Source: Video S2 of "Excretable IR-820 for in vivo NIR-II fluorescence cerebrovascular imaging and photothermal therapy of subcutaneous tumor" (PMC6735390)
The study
The authors test IR-820, a small organic cyanine dye, as a contrast agent for fluorescence imaging in the second near-infrared window (NIR-II, 900-1700 nm) in living mice, including imaging of brain blood vessels, and as a light-absorbing agent for heating tumours.

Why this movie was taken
It belongs to the part on blood movement in the brain. An anaesthetised mouse with a glass cranial window received IR-820 intravenously (0.5 mg/mL, 200 µL); no genetic label is used. One region, about 150 µm below the skull, was filmed by wide-field (not confocal) microscopy with a 25× objective, 793 nm excitation and a 1200 nm long-pass emission filter. Single greyscale panel; brightness reports IR-820 fluorescence. Exposure 50 ms; the text gives 60 ms per frame, but whether the file keeps every frame is unsure. No clock or scale bar is printed; another 25× recording in the paper has a 633 × 506 µm frame, so roughly 1 µm per pixel if the same applies.

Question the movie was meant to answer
What can be seen of the vessels in this region, and of blood movement within them, over time?

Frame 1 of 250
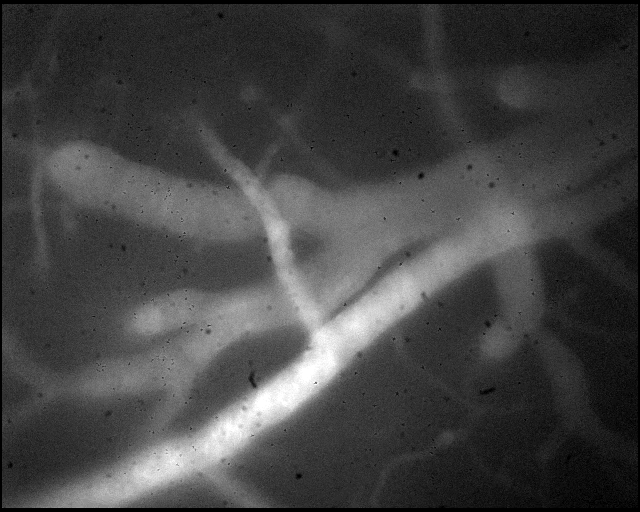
The system is the blood supply at the surface of the mouse cortex. Pial arteries feed penetrating arterioles, blood crosses capillary beds, and ascending venules return it to surface veins. Small cyanine dyes like IR-820 are known to bind plasma proteins, so the signal should mainly report plasma, with red cells displacing it. The movie will test whether uneven dye or excluded cells can reveal flow.

The dye already fills several vessel classes, while the tissue between them stays dark, as expected if an intact blood-brain barrier holds it in the lumen; part of the grey haze is out-of-focus light. The brightest vessel, about 40 µm wide if the borrowed scale applies, gives off a slender branch that crosses a broader, dimmer tree. That tree's limbs converge on a wide trunk and several end in rounded tips, suggesting veins joined by venules rising from depth. The bright vessel is probably an artery, but this needs flow direction: its branch would then carry blood away from it.

Its brightness fades along its length, and its lumen is mottled. An early dye-rich bolus reaching arteries before veins could explain this, as could depth, focus or uneven illumination. One frame cannot show movement.

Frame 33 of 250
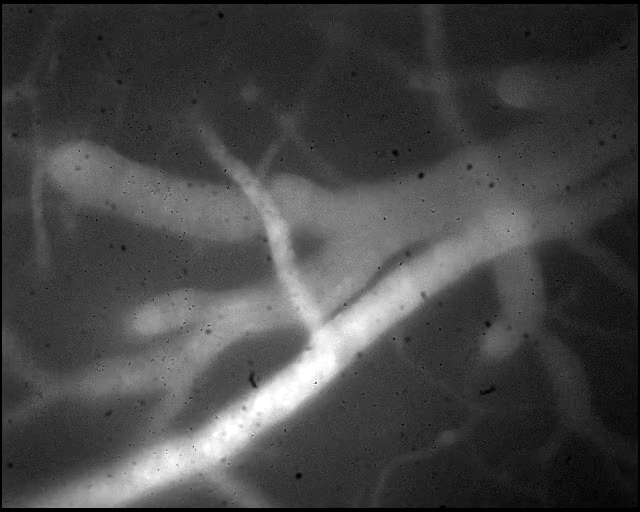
The dim tree is visibly draining blood toward its trunk over this interval, about 2 s if every frame was kept. Faint dye-bright streaks enter at the tips of its limbs and run inward. One starts in the upper limb's rounded tip and is past the crossing artery branch three frames later; near the end another runs most of the lower limb in two. They advance about 40-120 µm per frame, or 0.7-2 mm/s on the borrowed scale and interval, while mouse cortical venules average about 2.4 mm/s (PMC10362155). Flow from tips to trunk is what a vein shows, and the streak shape fits a small body blurred by a 50 ms exposure.

The cortex also nods about 2 µm and returns roughly every 15 frames, near 65 times a minute at 60 ms per frame. That is probably breathing, since mice breathe 75-97 times a minute under isoflurane (PMC4858227).

The venous tree does not fill toward the brightness of the putative artery, which weakens my early-bolus idea. No vessel changes width and no leak shows. Nothing can be followed in the artery, where faster blood would smear, so its flow direction remains open.

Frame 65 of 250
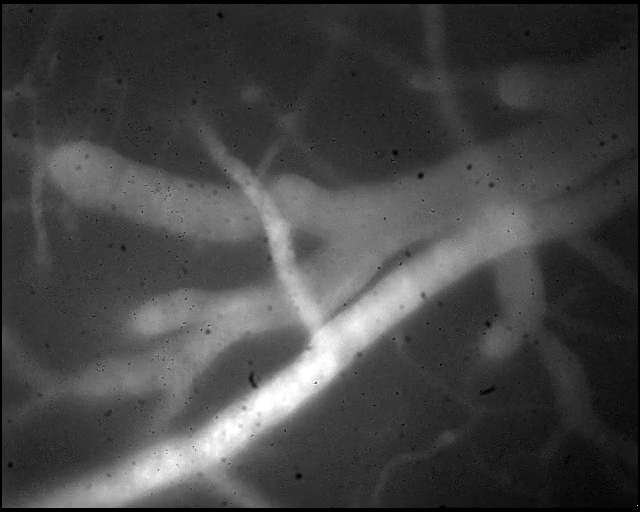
Blood keeps flowing from venule tips toward the trunk. Dye-bright bodies run inward along the lower limb and the limb beside the branch's origin, and later one starts in the upper limb's rounded tip and reaches the crossing artery branch two frames afterward. They cover roughly 60-130 µm per frame, or 1-2 mm/s on the borrowed scale and interval. Separate limbs therefore feed one trunk. The brightening and dimming of the tips and the streaks along the vein's axis largely follow these passages rather than noise alone.

The bodies could be plasma-rich gaps between red cells, dye-laden cells or dye aggregates; a wide-field view of moving brightness cannot separate them.

The supply as a whole is steady: the venous tree still has not filled toward the brightness of the putative artery, which again argues against a fresh bolus, no vessel visibly dilates or constricts, and the tissue between vessels stays dark. The small breathing-like nod recurs twice. The mottling in the artery changes from moment to moment, but no patch can be followed along it, so its flow direction remains unknown.

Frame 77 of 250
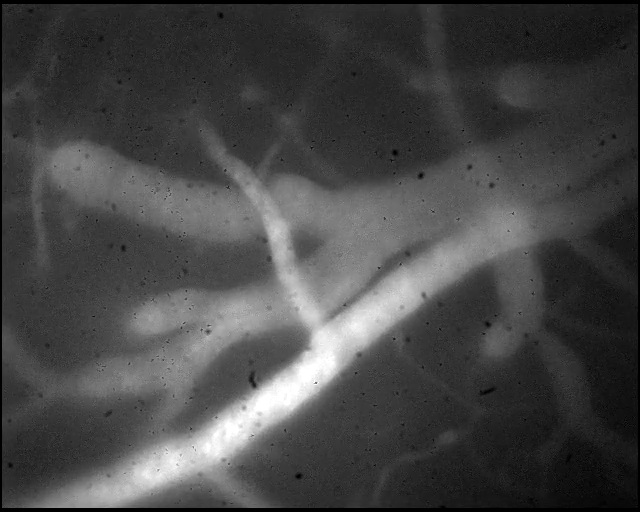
The lower venous limb carries another bright streak inward at the end of this short interval, about 0.7 s if every frame was kept. It lies near the limb's outer end and one frame later is near its junction with the neighbouring limb, a step of about 120 µm or 2 mm/s on the borrowed scale and interval. The direction is again from tip to trunk, as in earlier passages.

The cortex nods about 2 µm once and returns, in step with the earlier breathing-like rhythm. The artery's mottling rearranges without any patch moving consistently along the lumen, so changing mixtures of plasma and red cells there cannot be told from flicker and noise.

An anaesthetised mouse's heart probably beat several times in this interval, yet no artery visibly pulses. In other mouse studies, pial arteries widen by only a few percent or less per beat, about a micrometre here, so a pulse could easily be missed.

A small bright bead on a capillary-sized vessel beyond the artery stays in place. It is therefore probably a bend or a segment rising toward the surface, where the dye column is deeper, rather than a passing plasma gap.

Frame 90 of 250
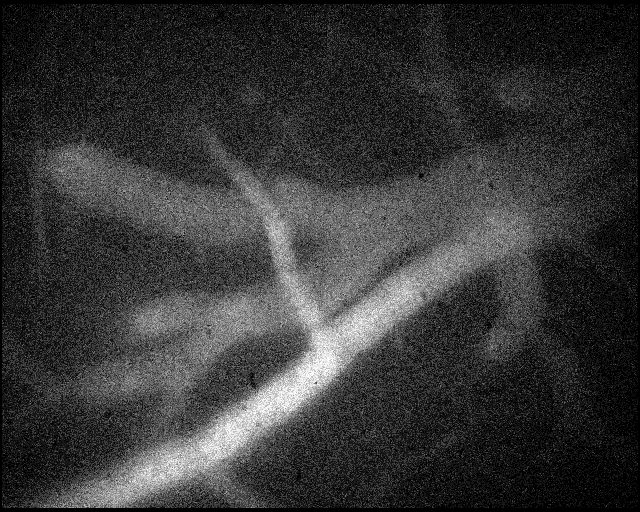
The cortical vessels return with the same layout and order of brightness after a gap of twelve blank frames, so nothing is known about blood movement during most of this interval. The putative artery and its branch still outshine the venous tree by about the same ratio, so the contrast between them is a lasting feature. Vessels and tissue dim together while the image turns grainy, as a shorter exposure or less averaging would cause; dye clearance from plasma could contribute but cannot be separated from this. The faint capillaries, including the one carrying the bead, sink into the noise, which does not mean they lost perfusion.

The artery's patchy mottling is no longer visible, so its earlier texture may owe something to processing. The streaks seen in the veins are a different matter, because they moved in order along the limbs. My elapsed times are less secure, since the recording may have been stopped and restarted across the gap. No vessel clearly changes calibre, and the artery's flow direction remains open.

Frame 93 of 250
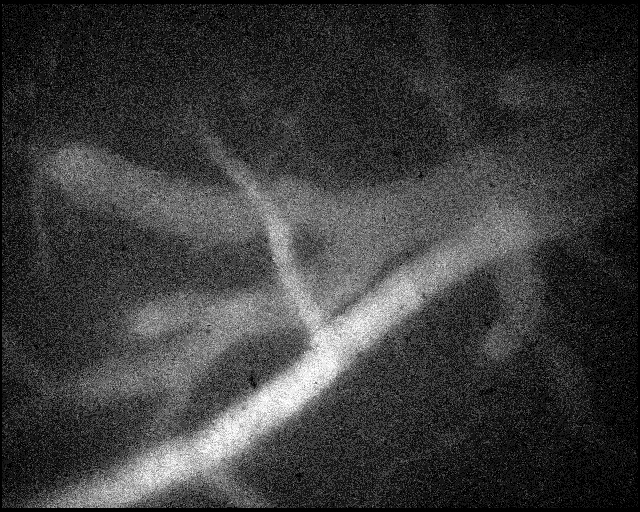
The blood column shows no clear passing front here. The putative artery and its branch dim together along their whole visible length for one frame, then recover to slightly brighter than before, and the tissue between vessels dims at least as much. At typical surface-artery speeds, a dye-poor or cell-rich parcel should sweep along the vessel rather than alter it all at once, and it would not darken the tissue. A change in illumination, exposure or display scaling is therefore likelier.

The cortex itself moves by less than a micrometre on the borrowed scale, all vessels together in one direction. That is a fraction of the 2 µm breathing-like nod seen earlier, and probably the later part of one. Small apparent changes in the dark strip between artery and vein, and in the venule tip beyond the artery, lie within the graininess. The artery's edges are too blurred to show dilation, and its flow direction remains open.

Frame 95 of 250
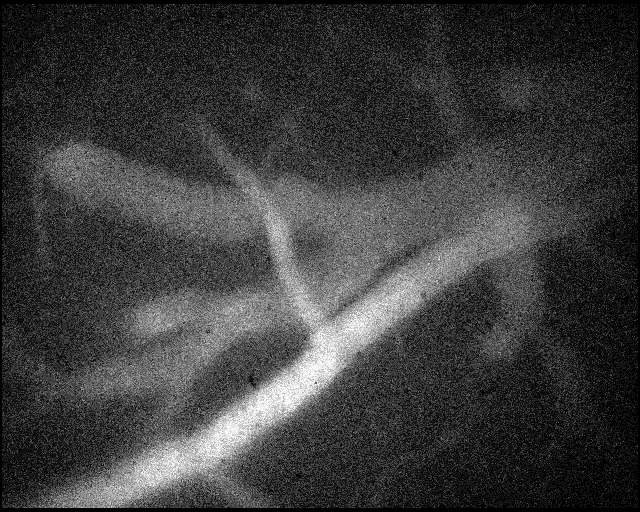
The cortex settles by about another micrometre on the borrowed scale, in the same direction as before and without a return, while the blood column still shows no moving front. Taken with the last interval, this looks like the falling half of one breath. The apparent sharpening of some vessels and blurring of others is no larger than the graininess, so it says little about depth.

The putative artery and its branch dim again for one frame along their whole visible length and recover, with the venous tree weakening too. The darkest tissue loses proportionally the most, about a quarter of its brightness against an eighth in the artery. A pulse or a dye-poor parcel would act on vessels first, so flickering illumination or display scaling is the better explanation, even though two dips two frames apart would fall near a mouse's heart rate. No vessel clearly changes calibre, and the artery's flow direction remains open.

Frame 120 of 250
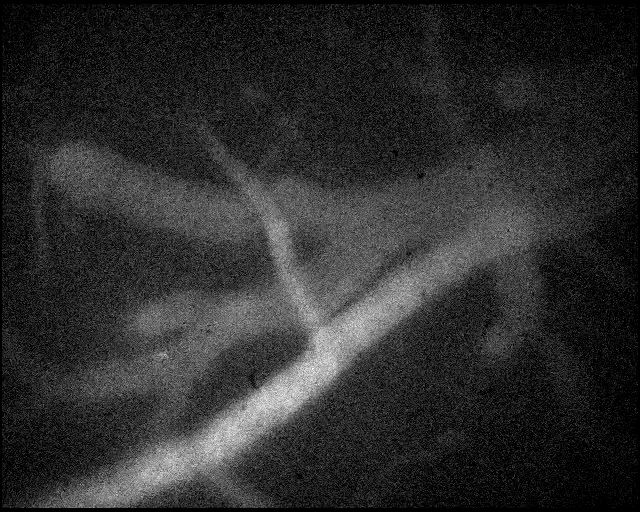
The venous limbs carry a run of dye-bright bodies toward the trunk. When the image clears, a bright streak moves about 50 µm in one frame along the lower limb. In the grainy stretch that follows, a body leaves the upper limb's rounded tip and two frames later is just past the crossing artery branch, about 230 µm on, or 1.9 mm/s on the borrowed scale and 60 ms interval. Others then enter the lower limb one after another at up to about 1 mm/s. Such bodies appear in the veins but not in the tissue between vessels, so they are not noise.

The capillaries beyond the artery reappear in the same places during the clear spell, with the stationary bead still on one of them, before noise hides most of them again. Their earlier disappearance was therefore a loss of visibility. The clearer view shows the vessel beyond the artery forking into the rounded tip and a fainter limb.

By the end, artery, branch and veins are all dimmer, with no advancing front, so lower illumination or display scaling is likelier than clearance. Speckled patches in the clear view suggest background subtraction, so dark tissue is weaker evidence against leakage than I implied. The artery's flow direction remains open.

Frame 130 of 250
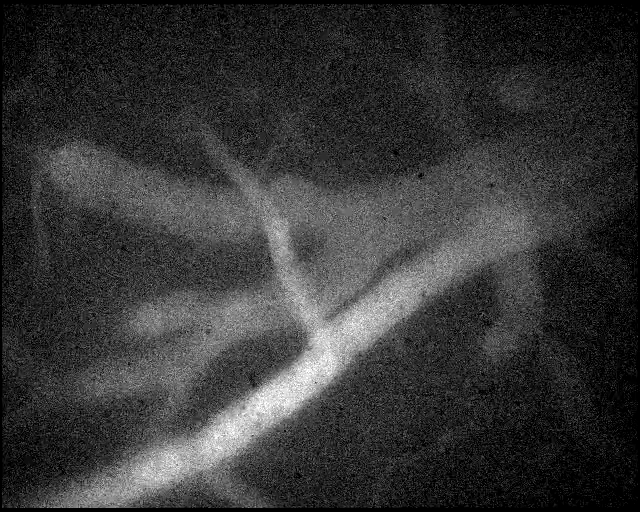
The veins again show blood moving from tip to trunk, now slowly enough to follow for several frames. A small bright body reaches the rounded tip of the upper venous limb, advances along it frame by frame, and passes the crossing artery branch five frames later. It covers about 250 µm in 0.3 s, an average near 0.8 mm/s on the borrowed scale and 60 ms interval, with steps from about 20 to 65 µm. In the lower limb the bright body seen at the start of the interval advances about 30 µm toward the trunk in one frame and is then lost.

This body is slower than the one that ran the upper limb shortly before. Blood near a vein's wall, or fed from a slower venule, is known to lag behind the central stream, so the difference need not mean that flow has fallen.

The bodies could be dye-laden cells, aggregates or plasma-rich gaps. Intravenous indocyanine green, a related dye, labelled no leukocytes detectable in the mouse retina (PMC4631782), so I would not assume leukocytes. Moving bright points have also been seen with that dye in macaque cortical capillaries (PMC7086344). Direction in the putative artery remains open, and no calibre change is evident.

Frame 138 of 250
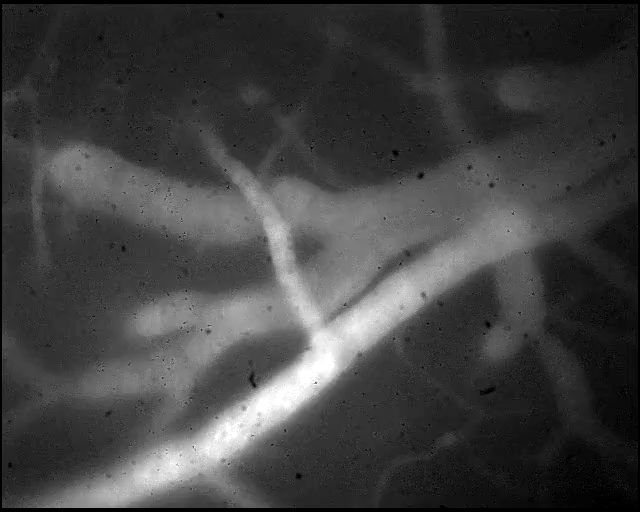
The circulation still holds its dye after a gap of seven blank frames: artery, branch and veins are bright again, and the capillaries beyond the artery reappear in the same places, with the stationary bead still on one of them. Plasma cleared of dye could not refill this evenly without another injection, so the earlier dimming was not clearance but a change in imaging or display.

The vein shows no bright body in the single clear view after the gap, but one frame says nothing about whether flow has changed, and no picture exists for the frames between. The artery still outshines the venous tree by about the same ratio as before the gap.

The fainter limb beyond the artery now splits into finer twigs, consistent with a small vein collecting from smaller venules, although flow there is unseen. No vessel clearly changes calibre, and the putative artery's flow direction remains open.

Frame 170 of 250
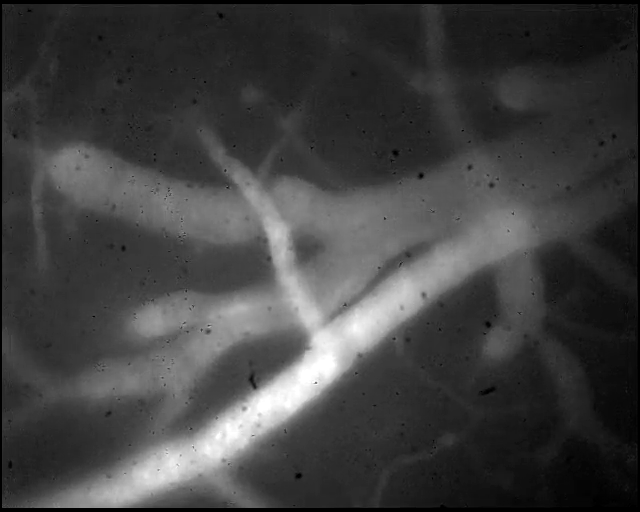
Blood passes from a fine vessel toward the vein while the supply as a whole stays steady. A bright body comes down a vessel too thin and dim to be seen at rest, advancing about 10-50 µm per frame, or roughly 0.5 mm/s on the borrowed scale and interval. It crosses the far end of the artery's branch, then turns sharply and runs along the upper venous limb toward the trunk. This fits a capillary or small venule emptying into the vein, although the view cannot exclude its lying just over it. Mouse cortical capillaries average about 1 mm/s (PMC10362155). At nearly the same time streaks run inward along the lower limb and along the near edge of the upper limb, so several feeders deliver to the trunk together. Their trails linger for a few frames, as averaging of successive images would cause.

The pale patch in the limb beside the branch's origin fades and returns without advancing at the end, so it may be another arrival from that limb's venule or only flicker.

The cortex keeps its 2 µm breathing-like nod about every 15 frames. No vessel visibly changes calibre, the artery-to-vein contrast persists, and the putative artery's flow direction remains open.

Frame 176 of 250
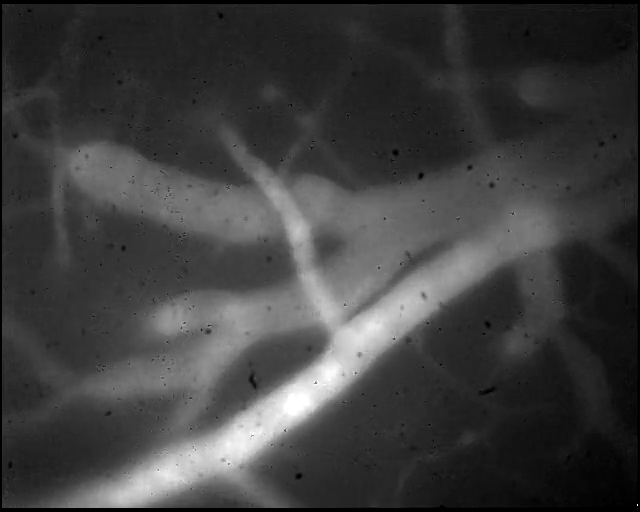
The cortex slides sideways as one piece, carrying artery, branch, veins and capillaries together by roughly 20 µm on the borrowed scale. Vessel spacing and calibres barely change, so this is not vasomotion or blood flow. The drift builds in one direction in two jumps of about 8 µm with a near-pause between them, far more than the 2 µm there-and-back nod of breathing, so a shift of the head or stage seems likelier. The dark specks do not move, placing them probably in the optics or camera rather than the brain.

Focus also changes: the venule tip and bead-bearing capillary beyond the artery soften, while capillaries near the upper venous tip become easier to trace. A depth change or tilt would do this without altered perfusion.

The artery's brightest zone does not travel with its wall, and ends as a compact patch. Uneven illumination or changing blood content could explain it, but a single patch gives no flow direction. The venous streak has weakened, perhaps through defocus.

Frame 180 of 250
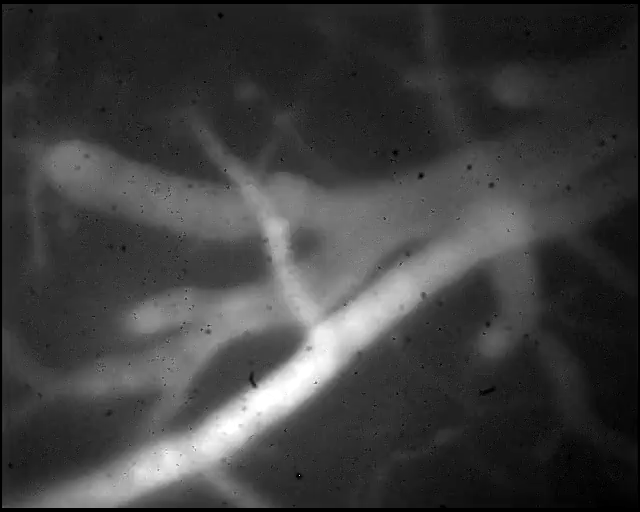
The cortex slips a little further the same way, pauses, and then reverses, still as one piece, while its blood column shows no travelling feature. The vessels move about 5 µm onward at first, hold, and then swing back by roughly 27 µm on the borrowed scale, mostly in the final step, to end slightly past where the sliding began. Artery, branch and veins move together without a clear change in calibre, so this is bulk tissue or stage motion, not vasomotion. A simple drift in one direction no longer fits, and the motion far exceeds the breathing-like nod.

Focus swings the opposite way from the last interval: the rounded venule tip beyond the artery sharpens, while capillaries near the upper venous tip fade. The two groups probably lie at different depths or on a tilted surface, so that fading need not mean lost perfusion.

The artery's bright patch first stays put, which does not fit a parcel carried at surface-artery speed, then spreads along the lumen toward the branch's origin as the wall slides beneath it. Brightness that does not follow the wall strengthens the case for uneven illumination, although mixing blood could add to it. The artery's flow direction remains open.

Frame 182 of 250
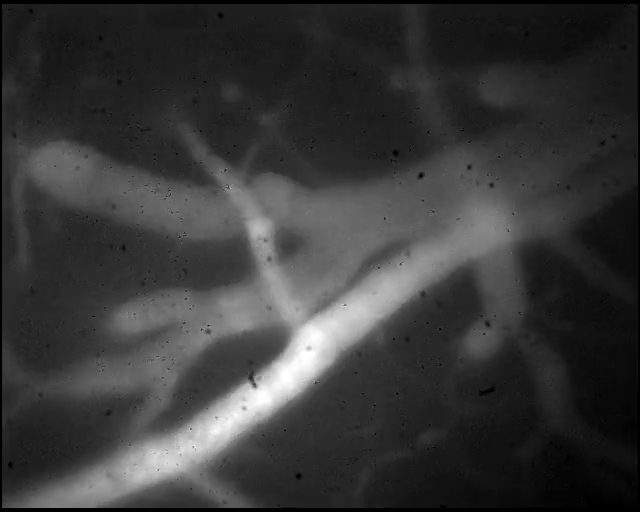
The cortex keeps sliding under the window as one piece, with no sign of a vascular response. Artery, branch, veins and capillaries shift together by roughly 15 µm on the borrowed scale, in two similar steps that continue the backward swing, while the specks stay fixed and no calibre clearly changes. This continuous slide fits head or stage movement better than a heartbeat. The rounded venule tip beyond the artery now stands apart more clearly from its neighbouring limb, probably through a small focus change.

The movement helps separate anatomy from lighting. The branch's bright spot, at its bend beside the upper vein, travels with the wall, so it is probably a bend or vessel overlap. The artery's brightest zone lags behind, reaching the branch's origin as the wall slides past. That supports uneven illumination over a dye parcel. The pale venous patch also seems to lag, so lighting may contribute to it as well. No blood feature can be followed, so the artery's flow direction remains open.

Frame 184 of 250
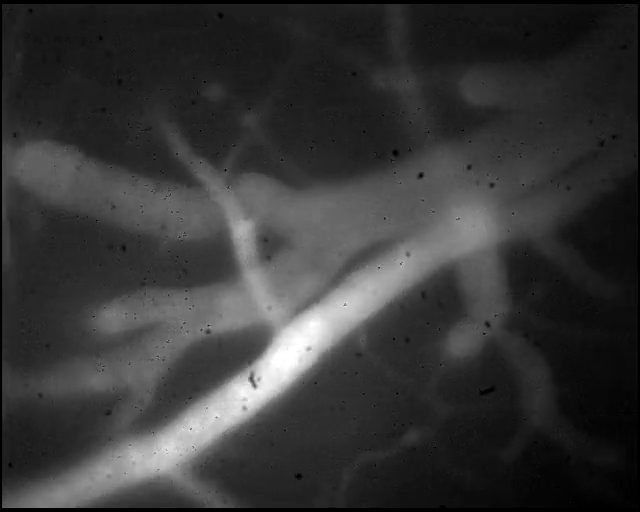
The cortex keeps sliding as one piece, another 18 µm or so on the borrowed scale in two similar steps, with no clear change in calibre and so no sign of vasomotion. The capillary bed beyond the artery comes into better focus as it moves: a thin vessel now runs from beside the artery toward the bead-bearing capillary, and the fainter limb's twigs stand out. These vessels probably moved nearer the focal plane, since perfusion need not have changed. The bead travels with its capillary, which confirms that it is anatomy.

The artery's brightest zone now travels with its wall, staying beside the branch's origin, so fixed lighting alone no longer explains it; extra dye depth where the branch leaves is likely to add to it. The pale spot at the artery's far end, where it meets the forked limb, also moves with the tissue. Overlapping vessels would add their light there, but a true junction would look similar, so I was too confident in calling that limb venous. No blood feature can be followed, and flow direction in the artery remains open.

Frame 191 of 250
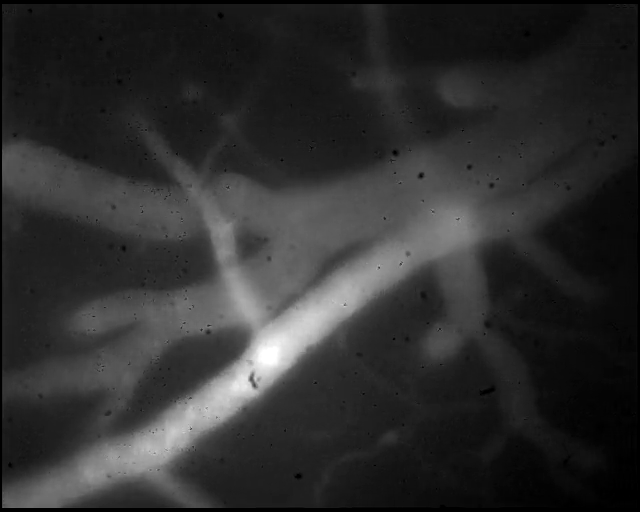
The lower venous limb delivers another bright streak toward the trunk during a pause in the slide. It advances about 100 µm between neighbouring frames, near 1.6 mm/s on the borrowed scale and interval, while the vessel walls hold still. Venous drainage therefore carries on unchanged through the tissue movement.

The cortex slides again as one piece, by roughly 20 µm, with an early step, a near-pause and two final steps. Artery, branch and veins move together and none clearly changes calibre, so bulk motion still explains this better than vasomotion.

The artery's brightest zone continues to follow the wall. It shrinks to a compact spot just beside the branch's origin and closes on the fixed specks. A locally deeper dye column at the branch point, brought into a brighter or dimmer part of the beam, could account for both the earlier lag and the present tracking. Locally mixing blood is possible, but a parcel carried at arterial speed would not linger here.

As the spot sharpens, artery, branch and veins dim together, probably through focus or display scaling rather than dye loss. Nothing advances along the artery's lumen, so its flow direction remains open.

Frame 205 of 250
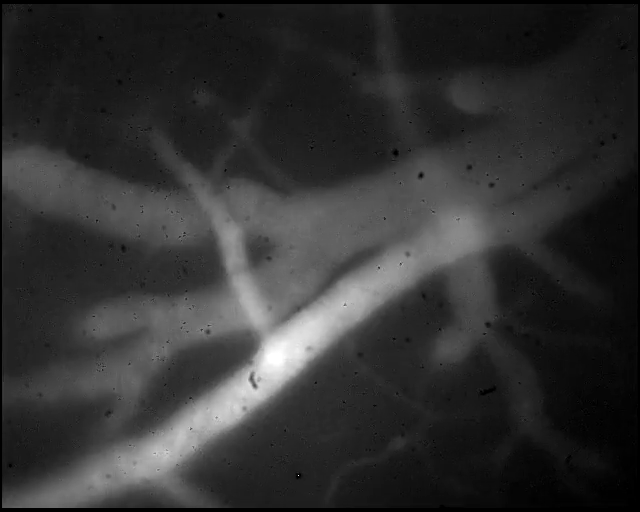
The cortex slides further as one piece, holds still, then reverses, ending slightly past where this interval began. The outward shift is roughly 20 µm on the borrowed scale and the faster return about 29 µm. Artery, branch and veins move together without a clear change in calibre. This is the second reversal, and the tissue holds still for about half a second between the two movements; head or stage adjustment is still my preferred cause, since slow breathing would be expected to repeat regularly.

The artery's bright spot follows the branch's origin out and back, by a shorter distance. This supports a locally deep dye column at the junction seen under uneven light, since blood would not be expected to reverse along with the wall.

Capillaries on both sides of the artery become clearer, with a thin one appearing beside the bead-bearing vessel. The rounded tip beyond the artery now looks like a hooked end joining its neighbouring limb, probably a vessel turning into depth. Focus can explain this without new perfusion, and no blood feature reveals flow direction in the artery.

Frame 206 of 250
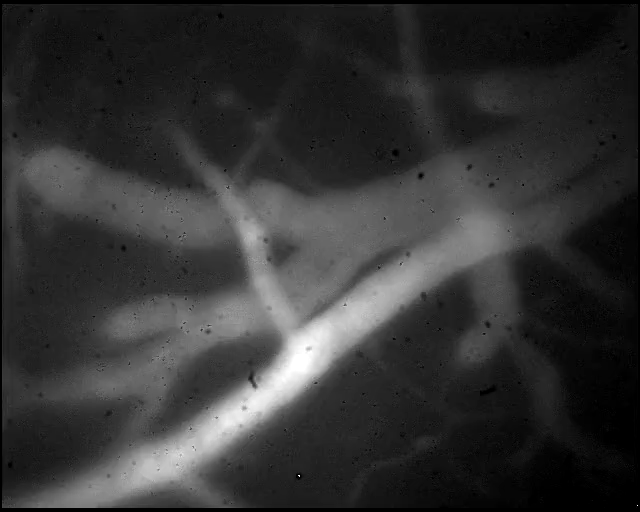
The cortex jumps sideways as one piece between two neighbouring frames, carrying artery, branch, veins and bead-bearing capillary together by roughly 23 µm on the borrowed scale while the specks stay fixed. No calibre clearly changes, so this is bulk movement rather than vasomotion. The step continues the return already under way and is about ten times the breathing-like nod, which favours head or stage adjustment over breathing.

The shift brings the far end of the upper venous limb into view as a blunt, rounded tip. The vessel probably turns into depth there, as expected where an ascending venule joins a surface vein, although the turn itself is out of focus.

The artery's brightest spot again moves with the branch's origin but stretches along the lumen, consistent with a deeper dye column there under uneven light. Mixing blood could contribute, but one step cannot show flow direction. The capillaries beyond the artery soften, probably as they leave focus rather than lose perfusion.

